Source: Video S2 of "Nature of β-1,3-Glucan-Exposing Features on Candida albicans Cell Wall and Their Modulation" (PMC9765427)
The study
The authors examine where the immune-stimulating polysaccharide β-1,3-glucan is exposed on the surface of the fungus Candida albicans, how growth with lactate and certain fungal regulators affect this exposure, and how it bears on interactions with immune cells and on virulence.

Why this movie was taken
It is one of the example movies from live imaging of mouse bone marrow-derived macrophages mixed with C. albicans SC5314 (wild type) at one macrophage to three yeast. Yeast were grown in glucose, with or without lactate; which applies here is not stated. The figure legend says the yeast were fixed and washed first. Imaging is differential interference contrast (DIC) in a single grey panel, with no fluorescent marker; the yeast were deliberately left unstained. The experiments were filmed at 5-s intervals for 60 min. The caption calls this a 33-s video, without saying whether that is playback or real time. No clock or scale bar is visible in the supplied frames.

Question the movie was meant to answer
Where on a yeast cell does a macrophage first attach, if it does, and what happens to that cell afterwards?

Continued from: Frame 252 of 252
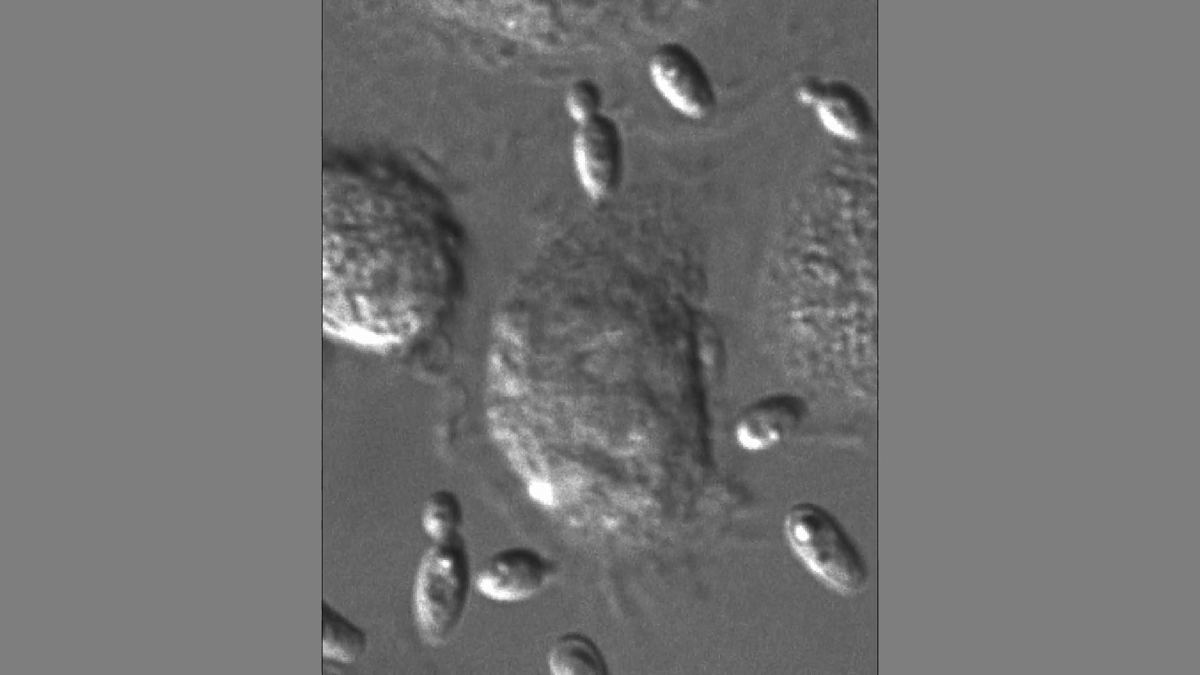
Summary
Macrophages take up yeast by binding wall sugars through receptors such as Dectin-1, then pushing an actin-based cup around the target; in other work, mannan masks much of the glucan. Here no yeast was engulfed, but one appears to become attached. Early on (frames 1–56), a bud lay against the central macrophage's lower left margin, and a raised fold of the macrophage's lower right flap met the end of a budless yeast; both contacts were gone at frame 57. Those losses were not filmed: all four macrophages change texture at once between frames 56 and 57, by as much as over roughly 40–55 ordinary frames, so the recording has a gap. A second mother's far pole reached the upper margin by frame 106, slid along it, then settled there from about frame 141 to the end while its bud kept swinging. A lone yeast, which came into focus as if sinking early on, repeatedly approached and left the right margin (frames 157–252). The macrophages kept remodelling folds and lobes. The yeast rocked and drifted without obvious growth, as fixed cells would. Frame numbers are the only safe times: one frame per 5 s would give about 21 min plus the gap, but that mapping is unconfirmed.

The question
The movie answers partly. The best-supported attachment is at a mother's pole opposite its bud, at the central macrophage's upper margin. From frame 141 the pair turns about that pole: over intervals of ten frames the pole typically moves about a third as far as the bud, whereas other yeast, and this pair earlier, turn nearer their middles. A small point of membrane meets the pole, but no cup follows and the yeast is not ingested. C. albicans yeast bud in a bipolar pattern (PMC4881018) and dectin-1 staining gathers around bud and birth scars as well as at small foci (PMC7343991), so the pole could carry a scar; unlabelled DIC shows neither scar nor glucan, and friction with the dish is not excluded. The other candidates (the lower left bud, the budless yeast at the lower right flap, the lone yeast on the right) were transient. Another budded yeast stays beside the right-hand macrophage, but its swings argue against a fixed tether at the bud.

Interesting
1. Fine strands run between the macrophages and end near several yeast, including the bud of the right-hand pair (106, 187) and the neck region of the upper pair (57–95), which swung across its strand without being pulled. They could be filopodia sampling yeast, bridges between cells or passive retraction fibres. I am confident of the strands, but not of adhesion. Imaging labelled actin and membrane while pulling yeast with optical tweezers would test this.

2. The central macrophage remodels folds on its right side while its body barely moves, including where no yeast lies. The lower right fold sharpened while a yeast lay against it and had flattened once that yeast was gone, but one example cannot separate response from coincidence. Constitutive ruffling or macropinocytosis would explain the rest. I am fairly confident of the pattern, not the cause. Fluorescent dextran uptake, with and without actin inhibition, would help.

3. The upper mother's pole changes from a sliding to a nearly fixed end beside the macrophage. This may be adhesion stalled before a cup forms. Confidence is moderate for restraint and low for the receptor. Adding gentle flow, blocking Dectin-1 or mannan receptors, staining scars and imaging a Syk reporter would test it.

